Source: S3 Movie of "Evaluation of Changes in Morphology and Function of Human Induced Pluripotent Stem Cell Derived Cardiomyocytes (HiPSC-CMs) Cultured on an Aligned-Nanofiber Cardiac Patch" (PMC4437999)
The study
The authors grow commercially obtained human cardiomyocytes derived from induced pluripotent stem cells on gelatin-coated sheets of aligned PLGA (polylactide-co-glycolide) nanofibers, about 50 microns thick, or on standard flat culture plates, and compare the cells' structure, calcium handling, electrical properties and gene expression.

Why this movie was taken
It views a layer of these cells on the aligned nanofiber patch at two weeks in culture, by light microscopy at 10X; other movies show flat-plate and nanofiber cultures at 20X. There is a single panel with no fluorescent marker; grey levels are transmitted-light contrast. No electrical stimulation is mentioned for this movie. The frames appear to be a camera recording of a computer screen: pale borders and a mouse pointer are visible, and the image window shifts between first and last frames, so camera motion must be separated from sample motion. No clock or scale bar is visible; the frame interval is not stated.

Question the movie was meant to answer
What movement, if any, does the cell layer on the patch show, and how is it distributed over the field and over time?

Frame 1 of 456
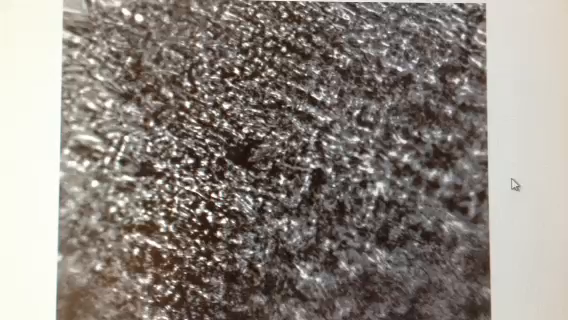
This patch is a living muscle sheet: human iPSC-derived cardiomyocytes attached by integrin adhesions to gelatin-coated, aligned PLGA nanofibers. In other work, aligned fibers guide such cells to elongate and line up their myofibrils, so they shorten mainly along one axis. These immature cardiomyocytes commonly beat unstimulated, because weak inward-rectifier potassium current leaves their resting potential unstable, and pacemaker current and calcium cycling can carry it to threshold. Calcium entering through L-type channels then triggers sarcoplasmic reticulum release, and calcium binding to troponin lets myosin pull on actin. Gap junctions pass the depolarization between neighbors. The movie tests whether this layer moves, and whether it moves as one coupled sheet or in separate patches; a flexible scaffold could also carry passive motion from active to quiet regions.

At two weeks, material covers nearly the whole field, with short, elongated profiles sharing a diagonal trend most clearly in the upper part, consistent with fiber guidance. Elsewhere the texture is more granular, with rounded refractile bodies that may be loosely attached or dying cells, and a few dark gaps. Focus varies, probably because the patch is not flat, so cell borders and sarcomeres are unresolved. One frame cannot tell whether the layer is contracted, relaxed or quiescent.

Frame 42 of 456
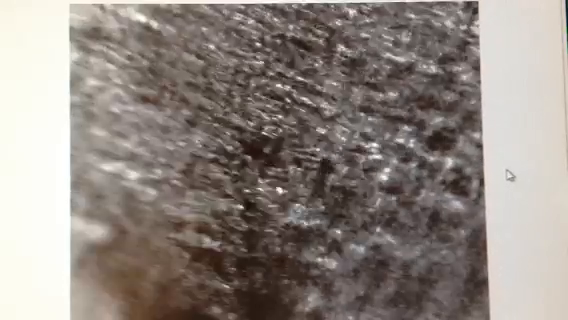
The layer first settles and then begins a fast movement, most simply explained by cardiomyocytes ending one pull on the patch and starting a contraction. Through about frame 33 the band of sharp texture retreats from the center to the left side, while the whole field slips upward by roughly 2% of the window width relative to the pointer. Frame 1 was therefore not the resting state, and the matrix and bent nanofibers are probably still recoiling from an earlier displacement. The recording camera also reframes the window here, but that alone cannot carry focus across the patch.

From about frame 34, and fastest from frame 39, the motion turns sideways. On the left, granular highlights draw out into oblique streaks, then blur, while the pointer and window edge stay sharp. The central dark gap shifts modestly toward the right side, which keeps its coarse texture. This unevenness argues against a rigid stage shift and suggests regional shortening, with the lower left probably tilting or buckling out of focus. Passive flexing remains possible, and this sideways movement has not yet relaxed, so it is not proof of a beat.

The rounded bodies I suggested were loose or dying cells may be focus-dependent highlights within the sheet, and streak direction alone cannot show cell alignment.

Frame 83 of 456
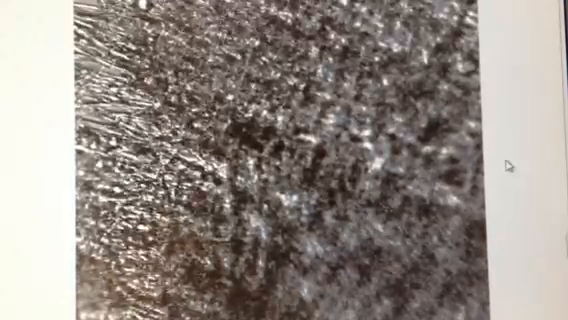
The sheet completes its shortening and then relaxes, so the movement begun earlier now looks like a contraction-relaxation cycle, most simply a spontaneous beat. Displacement is greatest near frame 49: the left side is fully defocused and the central dark gap lies farthest toward the right side. By frame 56 the gap is moving back, most recovery comes by frame 69, and the layer then stays nearly still, as in diastole.

During relaxation, SERCA and sodium-calcium exchange probably clear calcium, troponin releases it and cross-bridges detach, while the stretched matrix and bent nanofibers recoil. The left side regains fine, roughly parallel streaks, either elongated cells or underlying fibers, as the upper right loses its sharp oblique texture. Sharpness therefore passes across the patch, suggesting it tilts or flexes out of plane as a connected sheet. The right side is thus less stationary than I suggested, although active shortening there cannot be separated from passive pulling. Repetition is still needed to establish rhythm.

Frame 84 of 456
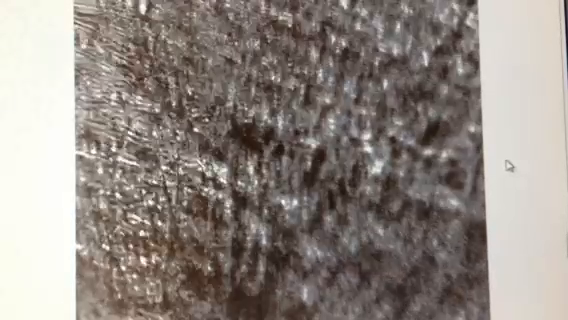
The quiet layer moves again, but in a different direction: the whole field shifts downward in one step. The left side moves about 7 pixels' worth, under 2% of the window width, the central dark gap about three-quarters as far and the right side about half to two-thirds as far. The pointer and window edge hold still, so the recording camera did not jump, and the gradient across the patch argues against a purely rigid shift of the dish. Highlights across much of the field draw out vertically, consistent with motion blur, though video compression may add to the smearing.

The shift runs largely across the oblique streaks on the left, with almost no sideways part, unlike the rightward excursion before. If those streaks mark the cell axis, direct shortening should mainly act lengthwise, so the sheet is probably being bent or pulled by contraction elsewhere, perhaps beyond this field. A bump to the dish or stage remains possible.

The sample image appears to refresh only every few video frames, so the suddenness of a single step says little about the true speed. One step cannot establish a beat; a return to the resting position would favor one.

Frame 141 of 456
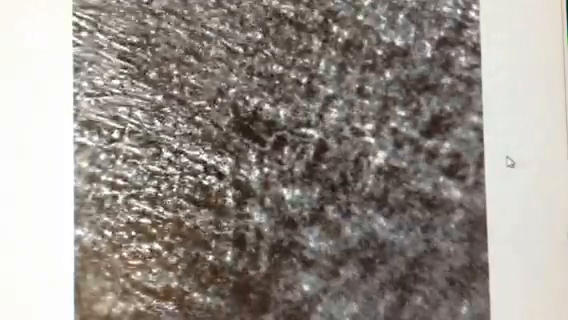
The sheet makes two movements in turn, downward and then sideways, so more than one pull probably acts on the patch. The jerk at frame 84 was the start of the first: the field keeps sliding downward, by about 3% of the window width near frames 100–104, as the band of sharp texture moves from the left to the center. It takes some twenty frames and repeats no part of the first excursion's rightward path, so a brief bump is unlikely.

The second excursion to the right begins only near frame 107, when the left side blurs, and peaks near frame 121. It is half reversed by about frame 130, and by frame 141 the left streaks are sharp again. Rise and recoil each take about 15 frames, as in the first cycle, which favors spontaneous, repeated shortening by calcium-activated cross-bridges with elastic recoil of the nanofibers. The downward shift reverses over the same interval.

The patch tilts or lifts through the focal plane, so the largest movement need not mark the strongest cells. Two directions could mean two contracting regions that are poorly coupled, one perhaps outside the field. Slow swaying of a loosely held patch could also give the downward part, and two lateral cycles cannot establish rhythm.

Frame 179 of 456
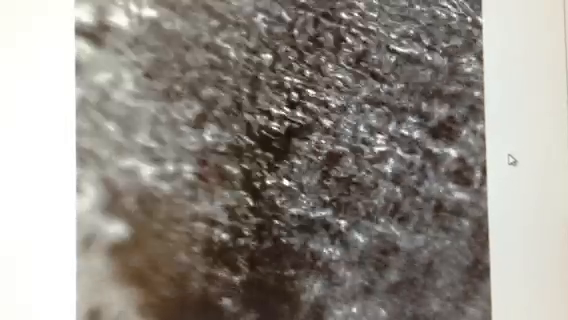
The sheet settles, slips slowly, then begins a third rightward excursion, which strengthens the case for repeated spontaneous beating. Left-side streaks move slightly outward to about frame 149, probably as the matrix and nanofibers finish elastic recovery; a sudden gain in crispness at frame 151 is a video-compression refresh. From about frame 148 to 170 the whole field then slides downward by about 2% of the window width. Every region moves equally and focus does not change, unlike the downward movement after frame 84, so drift of the dish or stage explains this at least as well as the tissue.

Movement turns abruptly sideways at frame 173, when left-side highlights smear obliquely, and by frame 179 that side is defocused while the sharp texture and central dark gap have shifted rightward. The pointer barely moves, so the patch itself is again bending through focus. This smear runs roughly along the streaks, as expected if aligned cells shorten lengthwise, although active and passive areas remain inseparable. Pacemaker current or calcium cycling has probably brought coupled cells back to threshold.

The onset follows the previous rightward one by about 66 frames, close to the first spacing. Relaxation has not yet appeared.

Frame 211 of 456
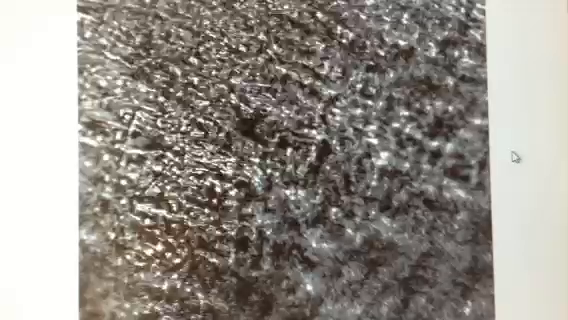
The sheet completes its third rightward excursion and recoils, so a repeated spontaneous beat is now the best reading of the sideways motion. The excursion slows toward a limit near frames 187–190, when the left side is fully defocused and the central dark gap lies farthest right. This slowing probably reflects active force coming into balance with the elastic resistance of the bent nanofibers and matrix. The sideways return starts near frame 191 and is half done by about frame 198, as calcium removal and cross-bridge detachment probably release the load.

Focus lags behind. The left side stays blurred until frame 203, when the field moves left and upward together, by more on the left than on the right, and granular texture returns. The sharp band then still lies left of center at frame 211 rather than at its resting place. A second downward displacement, like the one after frame 84, was probably added during this excursion and is now releasing, although slow settling of the patch would also delay refocusing.

Rightward peaks near frames 50, 121 and 187–190 are roughly 70 frames apart, giving the first evidence of a fairly regular rhythm, as expected of coupled pacemaking cells. Three cycles cannot exclude periodic passive swaying.

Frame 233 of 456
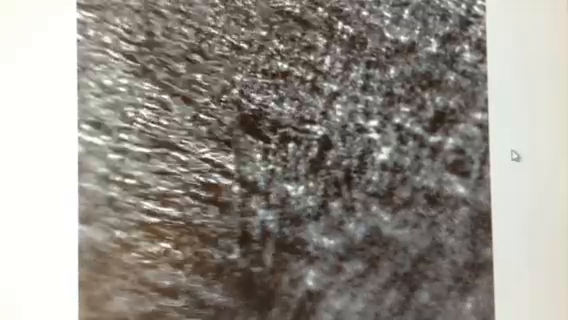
The sheet keeps settling slowly for most of this interval, then abruptly starts a fourth rightward excursion, as expected if pacemaking cells bring a coupled layer back to threshold. Through frame 229 the field creeps upward and the left side slightly outward, each by less than 1% of the window width, and the sharp band drifts toward its resting place without quite reaching it. Few cross-bridges are probably attached, leaving viscoelastic recovery of the matrix and nanofibers. The next beat therefore starts before the patch has fully flattened.

By frame 231 the left-side highlights are drawn into long oblique streaks while the pointer stays sharp, so a rapid upstroke of calcium-triggered shortening is the likeliest cause. These streaks are motion smear of granular highlights, not newly aligned cells.

The left side has moved about two to three times as far as the central dark gap, and the right side least. This could mean that contraction starts on the left, or that the left is the freer, more flexible part of a sheet pulled from elsewhere.

The third excursion began near frame 173, so this onset comes about 58 frames later. Creeping recovery followed by sudden movement again fits a twitch better than swaying, but the peak and relaxation are still to come.

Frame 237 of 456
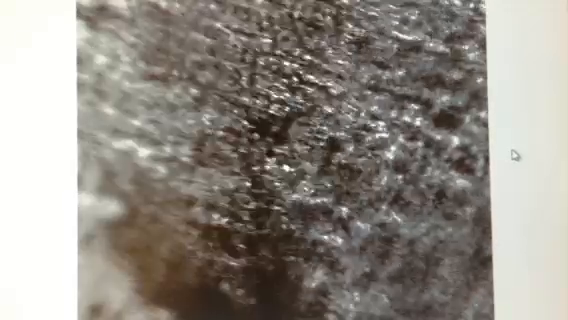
The fourth excursion builds rapidly across the patch, most likely as calcium-activated cross-bridges shorten the cardiomyocytes faster than the scaffold can resist. Within four frames the left side loses its streaks, starting from the lower corner, and the band of sharp texture moves to the center while the pointer stays put. The patch is again tilting or lifting through focus. The movement seems to pause at frames 234–236, but these are nearly identical across the whole field, so they are probably repeated video frames rather than a halt in contraction.

The central dark gap, nearly still at onset, now shifts rightward, and dark spots on the right follow by less. Cardiac sheets in other work conduct at centimeters per second, so excitation would probably cross a 10X field within about a frame. The lag therefore more likely reflects slack and bending in the patch than a visible wave of excitation, and cannot locate a pacemaker.

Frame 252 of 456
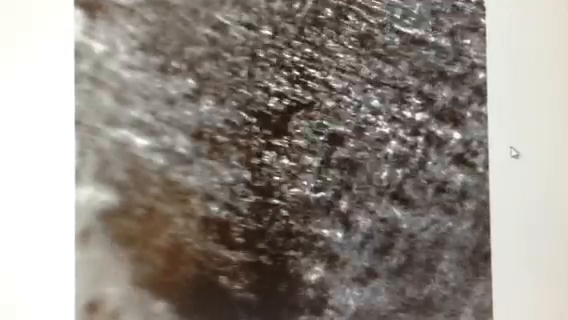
The fourth excursion reaches its peak, holds, and starts to recoil, so this onset also resolves into a full contraction-relaxation cycle. After frame 239 the sheet jumps to its limit: by frame 242 the left side is fully defocused and the central dark gap lies far rightward. It barely changes through frame 249, perhaps because cross-bridge force balances the elastic load of the bent nanofibers, though repeated video frames could exaggerate this hold.

By frame 252 the gap has moved back and oblique streaks return on the left, nearly restoring its frame-237 appearance. Falling calcium and cross-bridge detachment probably let the scaffold spring back along much the same path. The dark spots on the right have not regained their earlier clarity, so that side may still be settling into focus.

This peak follows the third by only about 52–59 frames, against the roughly 70 I noted earlier. The rhythm is therefore looser, or quickening, although uneven video timing could contribute.

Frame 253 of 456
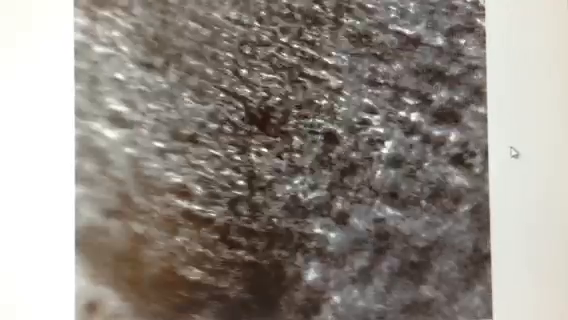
The sheet is in the fast part of its fourth relaxation, with the patch probably springing back as calcium falls, cross-bridges detach and the bent nanofibers and matrix release stored elastic energy. In one frame step the central dark gap slips further left and the right side follows almost purely sideways, so the recoil retraces the direction of the excursion.

Focus returns with it: short oblique highlights emerge across the left half and the defocused pale area retreats toward the lower left corner, as the upper right texture softens. The still pointer again places this motion in the sample. The highlights are probably cells or fibers coming back into focus, partly lengthened by motion smear, so they cannot measure alignment.

Sideways return and refocusing occur together here, with no clear downward displacement added, unlike the third relaxation, when focus lagged. That lag is therefore not a fixed property of the recoil. The lower left corner is still blurred, so recovery is incomplete, and uneven video timing may exaggerate the speed of this step.

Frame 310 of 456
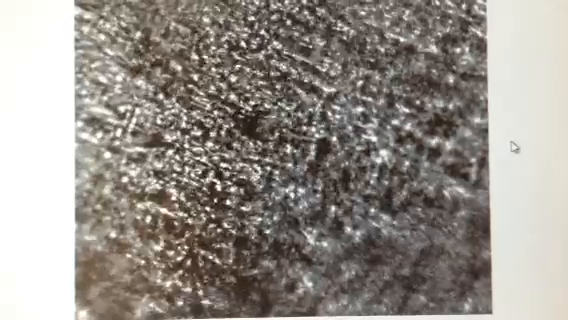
The sheet finishes its fourth relaxation, rests, and then is displaced downward, repeating the movement that began at frame 84. By frame 263 the left side has regained fine streaks and slides only slightly further outward to frame 272, probably slow elastic settling of the matrix and nanofibers after cross-bridges detach. From about frame 272 to 288 it is nearly still, consistent with diastole while pacemaking cells drift back toward threshold.

From frame 289 the field moves downward in steps, mostly by frame 300, until the left has shifted by about 4% of the window width and the right by somewhat less. Highlights smear vertically, and the sharp texture moves from the left toward the center by frame 310, while the pointer and window edges stay put. Sideways motion is slight. Recurrence with the same direction, gradient and focus change makes a chance bump at frame 84 unlikely.

This movement crosses the local streaks, so it is probably a pull from cells elsewhere in the patch, or passive rocking of a loosely held sheet, rather than lengthwise shortening of these cells. No new rightward excursion is clear by frame 310, about 79 frames after the fourth began, so the sideways rhythm has lengthened.

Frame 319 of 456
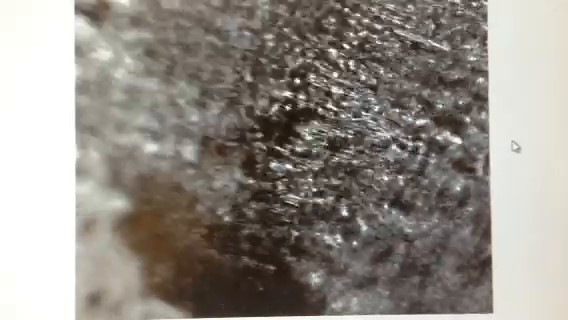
The fifth rightward excursion now starts and rises quickly on top of the downward displacement. Calcium-activated cross-bridges are probably shortening enough coupled cardiomyocytes together to overcome the scaffold's stiffness, as in earlier beats, while the other pull begins to release.

Blur spreads from the lower left toward the center, where granular highlights smear sideways to obliquely by frame 313. Frames 315–317 are nearly identical, probably repeated video frames rather than a pause. By frame 319 the left side is fully defocused, and oblique streaks sharpen to the right of the central dark gap as the bend carries that region into focus. The gap, which had slipped downward, now moves clearly rightward, again trailing the left side. The right side has made a little over half of its usual sideways shift.

The downward displacement precedes this excursion by about 22 frames, nearly the same order and lag as in the second cycle, whereas in the fourth no such displacement appeared. The sideways onset near frame 312 follows the fourth by about 80 frames, the longest spacing so far. A preceding stretch could alter triggering or load, but that is a guess, and no recoil has appeared.

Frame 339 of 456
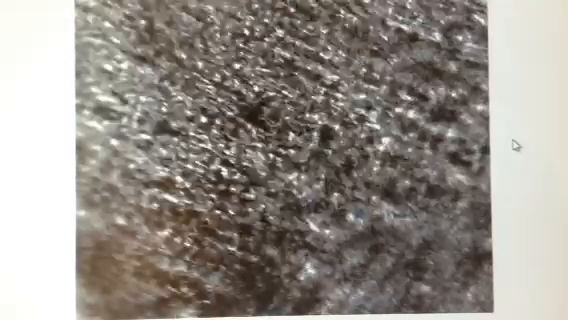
The fifth rightward excursion reaches its limit and recoils, so it too resolves into a full cycle, again most simply a spontaneous beat. After little change to frame 322, the sheet moves further: near frame 326 the central dark gap and the brownish patch lie farthest right and the left side is most defocused. In this last step the left moves about twice as far as the gap and about six times as far as the right side, as expected if the patch bends most toward its left part.

Return is slight by frame 329. By frame 332 the patch nearly regains its frame-319 appearance, retracing its path, and by frame 339 fine oblique texture covers most of the left, with the lower corner still blurred. Falling calcium and cross-bridge detachment probably let the nanofibers and matrix spring back. The earlier downward displacement fades over the same interval.

Sideways rise and recoil each take about 15 frames, as in the earlier cycles, so the twitch itself is stereotyped even when the downward movement precedes it. This peak follows the fourth by about 80 frames, against 58 for the one before, so triggering is irregular. A repeatable twitch at variable intervals fits beating better than free passive swaying.

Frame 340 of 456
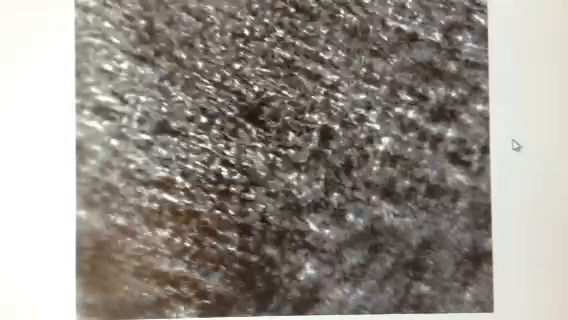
The sheet barely changes in this single step, so the fast recoil of the fifth cycle has slowed, at least for the moment. The bright oblique streak and the brownish patch on the left hold their positions, as does the central dark gap. The only differences are slight changes in the texture of a few highlights toward the still-blurred lower left corner, too small to separate from video compression.

If this is real slowing, most cross-bridges have probably detached, leaving the matrix and bent nanofibers to finish a slower, viscoelastic return. The residual blur suggests the corner has not yet settled into the resting focal plane, like the late refocusing after the third excursion. A repeated video frame could also look this still, so this step alone cannot mark the start of diastole.

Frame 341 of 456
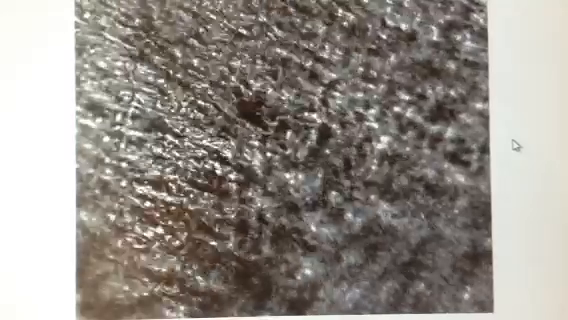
The sheet is still recoiling from its fifth excursion. The near-stillness at frame 340 was therefore probably a repeated video frame, not the slowing I suggested. On the left, the bright oblique streak and the brownish patch move a short way leftward and slightly upward, while the central dark gap barely shifts and the pointer stays fixed, so motion is again strongest in the freer left part of the patch.

Focus moves with it: highlights around the brownish patch become crisp and those nearer the gap lose some prominence, as if the bend is unrolling toward the lower left. Some of this sudden crispness could be a video-compression refresh, so the shift in position is the firmer evidence. Cross-bridges are probably still detaching as calcium falls, letting the nanofibers and matrix spring back. The lower left corner remains soft, so the sheet has not yet reached its resting position.

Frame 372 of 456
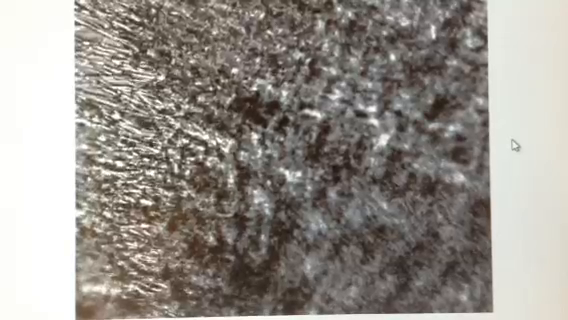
The sheet finishes its fifth relaxation slowly and comes to rest. Between frames 341 and 362 fine, roughly parallel streaks sharpen from the upper left down toward the lower corner, as the left side slides a little further outward and the whole field creeps upward. Two displacements are therefore fading together: the sideways bend, already mostly gone, and the remainder of the downward shift that preceded it. The downward part decays over several tens of frames, much more slowly than a sideways recoil, so viscoelastic recovery of the matrix and nanofibers, or slow release of tension elsewhere, probably dominates here.

From frame 362 to 372 the left-side streaks and brownish patch hold almost still, consistent with diastole while pacemaking cells drift toward threshold. The streaks may be aligned cells or bare fibers, which this contrast cannot separate.

No sixth rightward excursion has started by frame 372, about 60 frames after the fifth began near frame 312. That is within the 58–80-frame spacing already seen, so this pause does not by itself show a missed beat.

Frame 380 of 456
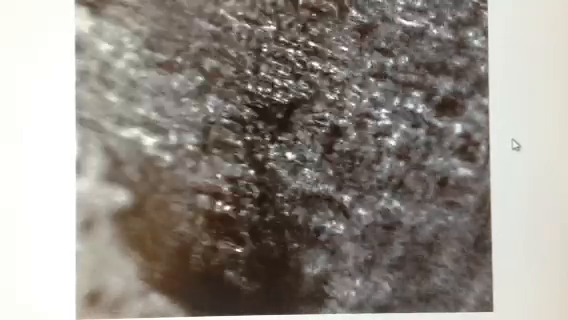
The sheet leaves its rest abruptly and starts a sixth excursion, most simply because pacemaking cells have again reached threshold and calcium-activated cross-bridges are shortening the coupled layer. Within one frame, by frame 373, the left-side highlights smear into oblique streaks and the lower corner blurs. The central dark gap hardly moves until about frame 377, then shifts rightward, trailing the left side as before. By frame 380 the left is defocused and crisp texture surrounds the gap, while the pointer stays put. The patch is again bending along its familiar path. The apparent steps are probably repeated video frames, not staged contraction.

A pale area bounded by a brownish zone now pushes in from the lower left, as at earlier limits. It could be the free edge of the patch being pulled inward, which would explain the large motion there, or simply strong defocus.

This onset follows the fifth rightward one by about 61 frames, after spacings of about 58 and 80, so the rhythm is variable around a mean of some 66 frames. No downward displacement precedes this excursion, as it did the second and fifth. The fast rise after rest favors a twitch over swaying, but recoil has not begun.

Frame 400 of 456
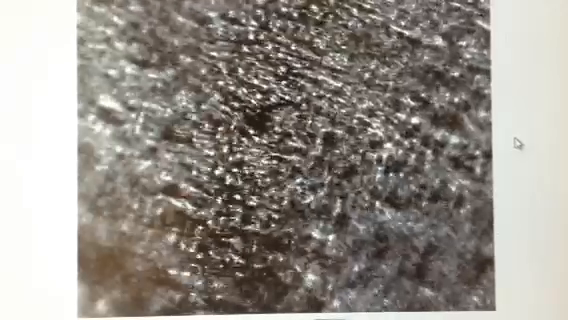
The sheet reaches the limit of its sixth rightward excursion and recoils, so this movement too resolves into a full cycle, most simply a spontaneous beat. After little change to frame 383, perhaps from repeated video frames, the central dark gap lies farthest right near frame 387. Return is slight by frame 390 and fastest to about frame 397, probably as calcium falls, cross-bridges detach and the nanofibers and matrix spring back.

A second movement overlaps it. From about frame 384 the whole field also shifts downward, at first by more on the left than on the right, reaching nearly 3% of the window width on the right by frame 400. The sharp band consequently stops near the center instead of returning to the left side, and the lower corner stays soft. The same downward displacement came before the second and fifth excursions but now arrives at the peak of a beat, so the two movements are not locked in phase. Two poorly coupled contracting regions could do this, as could beating plus slow rocking of the patch.

The pale area keeps its notched outline as it advances and retreats with the brownish zone, which favors a real edge or opening over simple defocus. The peak comes about 60 frames after the fifth.

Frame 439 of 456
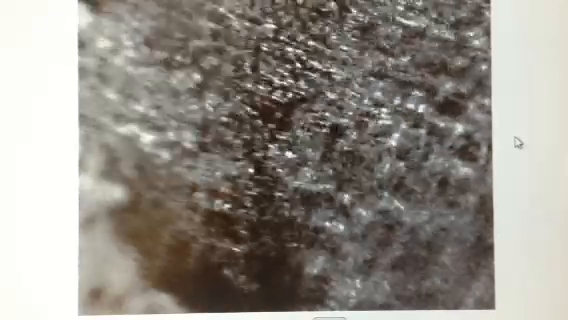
The sheet releases its downward displacement, pauses briefly, then starts a seventh rightward excursion, again most simply a spontaneous beat. After little change to frame 403, the field moves upward, mainly between frames 404 and 416, while the left side and the brownish patch slide outward and granular texture sharpens across the left. This recovery comes well after most of the sideways recoil, so it is the second displacement unloading rather than slow settling from the beat alone. The matrix and nanofibers are probably recoiling as the other pull relaxes.

From frame 424 to 430 the layer is almost still, but the sharp band has not quite regained its resting place, so the next beat arrives before full recovery. By frame 433 the left-side highlights smear into long oblique streaks, with the gap displaced by less than half as much. By frame 439 the left is defocused and the gap has moved clearly rightward. The pale area with its notched outline returns, and another enters the upper left corner, strengthening the case for a free edge being pulled inward.

This onset follows the sixth by about 59 frames, after spacings of 61 and 80, so timing varies modestly. Recoil has not begun, and passive swaying is not excluded.

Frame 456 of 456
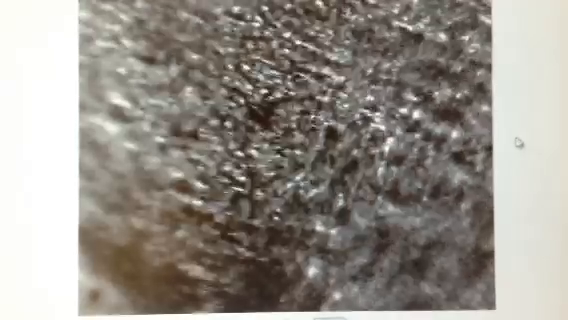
The sheet reaches the limit of its seventh rightward excursion and begins to recoil as the movie ends. After little change to frame 442, the patch swings to its limit at about frames 445–447, probably with cross-bridge force balanced by the bent nanofibers, and returns slightly by frame 450. Recoil is then fast: by frame 453 the frame-439 arrangement is nearly regained, and by frame 456 the sideways shift on the right is more than half reversed and oblique texture sharpens across the left-center, as calcium presumably falls and cross-bridges detach.

From about frame 448 the center and right also move downward, by just over 1% of the window width, as they did after the sixth peak. The lower corner is still soft, and this second displacement is probably starting again, but the movie ends before it can be confirmed.

The brownish border sweeps in and out while a small dark spot in the pale area stays nearly put, as expected if a free patch edge moves over fixed background.

This peak follows the sixth by about 60 frames; seven average roughly 66. The layer thus moves repeatedly, most on the left, probably by spontaneous beating, but without calcium or electrical signals, active cells cannot be separated from passively pulled regions, nor passive swaying fully excluded.

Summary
Human iPSC-derived cardiomyocytes on aligned nanofibers form a muscle sheet that can beat unstimulated. In other work such cells often lack inward-rectifier potassium current and have a depolarized resting potential [PMC4315032]; calcium-activated myosin then shortens them, and aligned fibers favor synchronous contraction [PMC10295015]. Here the patch makes two superimposed movements. Seven rightward excursions peak near frames 50, 121, 187, 245, 327, 387 and 446, about 66 frames apart; real time is unknown. Each carries the left side out of focus, as at frame 179, and recoils over a similar time, most simply because coupled cells contract and the nanofibers and matrix spring back.

A separate downward displacement of the whole field starts near frames 84, 289 and 384, probably also within the third excursion, and perhaps again at 448. It fades over some 30–60 frames, and the movie opens as an earlier one fades (frames 8–33).

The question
The layer clearly moves. The rightward motion is stereotyped: about 3% of the window width on the right each time, rising in about 15 frames, with onsets 58–80 frames apart. At its start the left moves roughly two to three times as far as the central gap, and the right least. Compare rest (frames 83, 288, 372) with displacement (50, 121, 187, 245, 327, 387, 446). The downward motion is more even across the field, though still larger on the left (compare 288 with 300). It precedes the second and fifth rightward excursions by about 22 frames, begins during the sixth and probably the seventh, and is absent from the fourth, so the two are not locked in phase.

The pointer and window edges stay put during these changes, so camera shake does not explain them. A uniform slip at frames 148–170, without focus change, may be dish or stage drift. Spontaneous beating is the best reading of the rightward motion; the source of the downward motion is unknown. Active and passively pulled regions cannot be separated, and beats per minute cannot be calculated.

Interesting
1. Two movements with different directions and timing share one sheet. Two poorly coupled contracting regions, one perhaps outside the field, could do this, as could one beating region plus slow rocking of a loose patch. I am confident that there are two movements, much less of their cause. Wide-field voltage or calcium mapping, with a fiducial mark on the dish, would separate these.

2. The patch bends along a repeatable path, with a notched border sweeping inward (frames 373–400 and 439–456). Cells shortening on one face could curl a partly free sheet. I am fairly confident of the bending, less of its cause. Side-view imaging, edge clamping and a myosin inhibitor would test this.

3. The longest interval between rightward beats, about 80 frames, follows the fourth and contains a downward displacement. Stretch from elsewhere could change pacemaking or load, or this could be chance; confidence is low. Pacing with force recording, and imposed stretch, would test it.

